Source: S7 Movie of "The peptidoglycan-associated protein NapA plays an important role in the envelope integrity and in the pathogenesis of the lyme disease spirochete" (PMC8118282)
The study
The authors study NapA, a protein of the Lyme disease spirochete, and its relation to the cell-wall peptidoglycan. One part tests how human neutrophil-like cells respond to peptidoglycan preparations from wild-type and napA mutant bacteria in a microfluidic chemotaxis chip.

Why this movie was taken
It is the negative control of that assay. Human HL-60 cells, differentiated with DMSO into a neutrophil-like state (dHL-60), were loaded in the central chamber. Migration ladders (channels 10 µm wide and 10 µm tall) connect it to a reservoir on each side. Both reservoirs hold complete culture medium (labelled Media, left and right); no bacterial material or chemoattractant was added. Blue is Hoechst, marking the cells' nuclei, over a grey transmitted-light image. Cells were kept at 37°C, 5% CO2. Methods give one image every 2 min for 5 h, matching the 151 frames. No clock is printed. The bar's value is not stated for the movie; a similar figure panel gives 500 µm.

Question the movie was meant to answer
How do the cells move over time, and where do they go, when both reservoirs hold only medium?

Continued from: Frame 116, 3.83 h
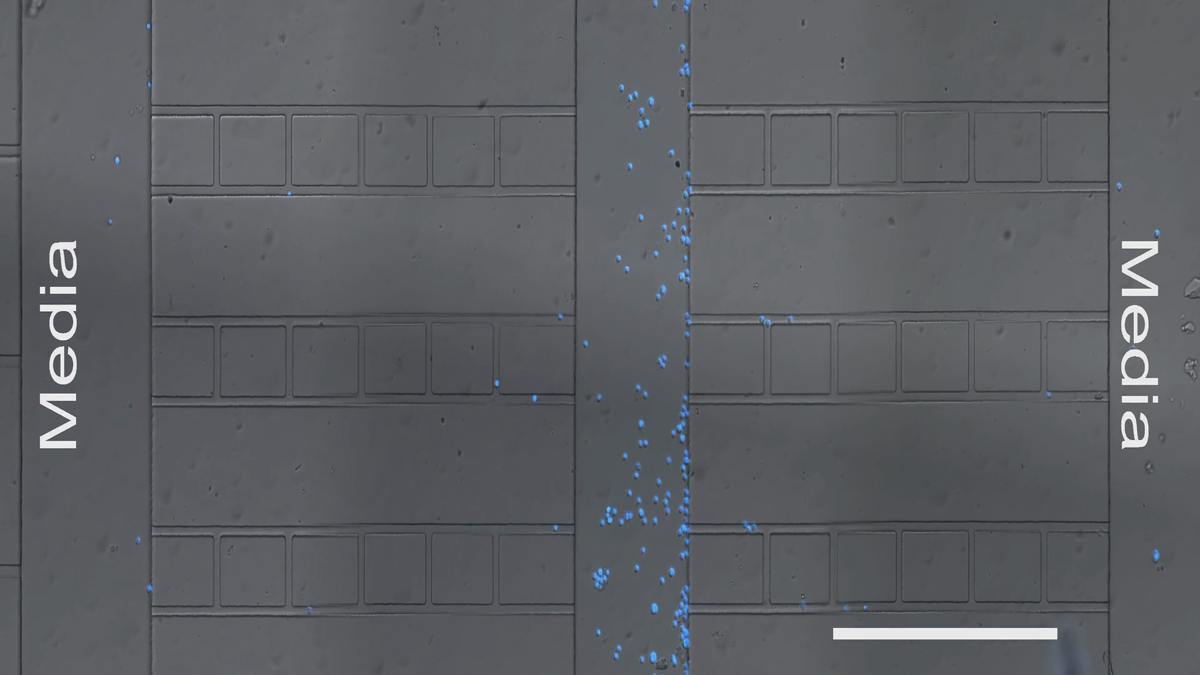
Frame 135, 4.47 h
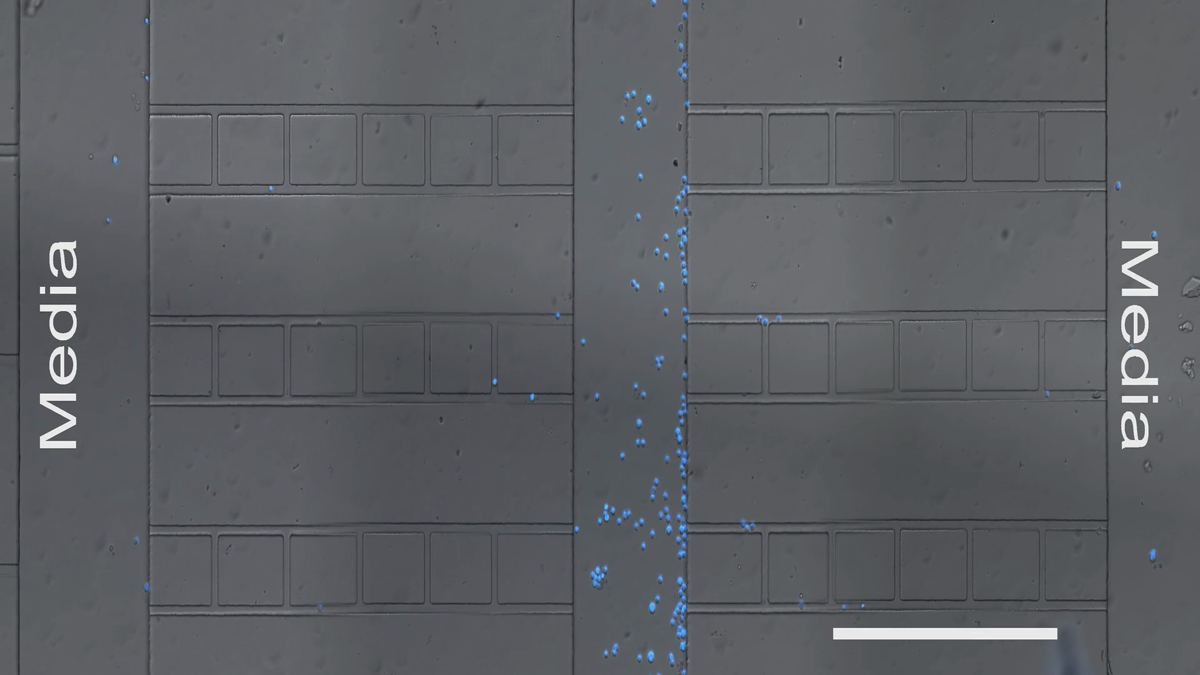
Movement in the ladders has nearly ceased, and no dHL-60 cell escapes into a reservoir. In the left lower ladder, the upper-rail cell finishes its creep toward the chamber, covering about 50 µm in 38 min (1.4 µm/min, 500 µm bar) and reaching the chamber edge at about 4.2-4.3 h, so even this mover ends inward. The left upper-ladder cell gains about 35-45 µm outward in the first few minutes and then stops, and the outer cell of the right middle group draws roughly 20 µm closer to its neighbours. Other ladder and reservoir cells stay put. Such slow creep in both directions suggests residual motility with weak fronts rather than guidance.

In the chamber, the rosette near the left wall remains compact, and stable adhesion explains it best. Several mid-chamber cells shift and the right-wall line fills slightly, without clear entry. Because both reservoirs hold the same medium, and any drift along the chamber has all but stopped, this one-sided gathering probably reflects tilt, wall adhesion or weak sideways flow rather than a chemical cue.

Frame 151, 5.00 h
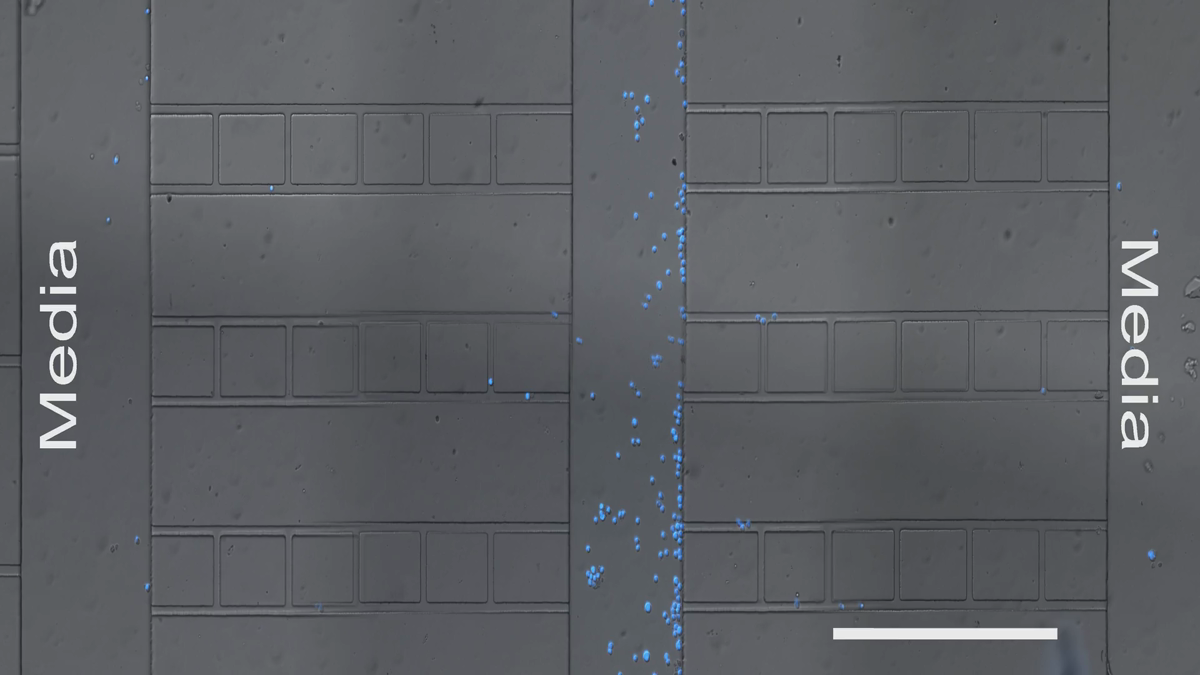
The dHL-60 cells end the run with only residual motility, and none escapes or clearly enters a ladder. The left lower-ladder cell that had crept to the mouth leaves it and moves along the chamber wall, about 50-60 µm in 32 min (1.7 µm/min, 500 µm bar). Ladder and reservoir cells otherwise stay put; even the left upper cell has stopped. In the chamber, a loose pair shifts and a cell nears the right wall at about 2 µm/min, while the rosette and wall line persist, fitting lasting adhesion. Weak fronts could drive this creep, though slow flow could contribute in the chamber.

Across the movie, medium alone gave an early burst of fast, reversing migration, with three clear escapes on the left and three on the right, none after about 1.35 h. This balance fits spontaneous polarity without guidance. Directed peptidoglycan responses should therefore exceed this baseline or favour one side, allowing for flow and the shrinking chamber pool.

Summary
The dHL-60 cells probably crawled by building spontaneous Rac-driven fronts, which the 10 µm channels help keep pointed along their length. From the first minutes (0.13 h), cells entered ladders on both sides, and the persistent ones ran at about 15-40 µm/min (if the bar is 500 µm). They turned into links, reversed and sometimes queued, most strikingly in the right middle ladder at 1.07 h. Six escaped between 0.67 and about 1.35 h, three on each side. Flow moved the chamber population separately: a slow drift toward its sparser end from about 0.27 to 0.9 h, a surge from 0.97 to 1.17 h that left about 120 of 165 nuclei, then a reverse drift that faded from about 4 µm/min to nearly nothing by 3.2 h. Ladder cells slowed over the same hours, from a median near 12 µm/min in the first half hour to about 4.5 by 1.9 h, with short runs until about 2.6 h and only creep, at most a few µm/min, after 3.2 h. By 5.00 h most were still, while many chamber cells lined the right wall and a rosette persisted near the left. Weakening fronts probably caused the slowdown; loss of the best migrators alone cannot.

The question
The movie answers it largely. With medium on both sides, a minority of cells migrate early, fast and in both directions, often reversing; most never visibly leave the chamber by crawling. The 0.67 and 1.07 h frames show ladder migration on both sides, and 0.67 h shows a cell at each middle ladder's outer end. Clear escapes were balanced, three left and three right. Ladder occupancy was less even: the 1.93 and 5.00 h frames show about five or six nuclei left and nine right. In the study's fMLP movie, by contrast, the fMLP-side ladders held roughly 80 nuclei between about 0.5 and 1 h and the medium side about six, so this right-hand excess is small beside a directed response. Flow, uncertain matching of nuclei and one field limit precise rates or a proof of no bias.

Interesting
1. The slowdown affects ladder and reservoir cells alike. Ladder cells in the fMLP movie and in a peptidoglycan movie slow on nearly the same schedule, to a median of 1-2 µm/min by about 3 h, so lack of a gradient does not explain it. Fatigue, stronger adhesion, declining viability, medium exhaustion or Hoechst and light toxicity remain. I am confident of the slowdown, not its cause. A viability dye, live actin and Rac reporters, late loading of fresh cells and an unstained control would separate these.

2. Some cells reverse as another approaches, once while their nuclei are about 100 µm apart (0.77 h). Pressure through confined fluid could couple them: in 5 × 5 µm channels a particle 100 µm ahead of a neutrophil moved nearly as fast as the cell, but in 10 × 5 µm channels one 150 µm ahead moved at only 0-5 µm/min (PMC7220926). Coupling may therefore be weak in these wider channels, chance repolarization is possible, and my confidence is low. Membrane labelling, turn rates compared with isolated cells, tracer beads and imposed pressure pulses would test it.

3. Chamber cells gather along the right wall, from about a quarter of the nuclear signal at 1.47 h to about 60% by 5.00 h, and a rosette near the left wall keeps its size for hours. The fMLP movie lacks such a wall line and the peptidoglycan movie leans to the left wall, so chip tilt, sideways flow or wall adhesion is likelier than a shared cue. Local LTB4 signalling in the rosette is speculative, and its lack of growth speaks against it. Rotating the chip, tracer beads, and integrin or LTB4-receptor blockade would distinguish them.

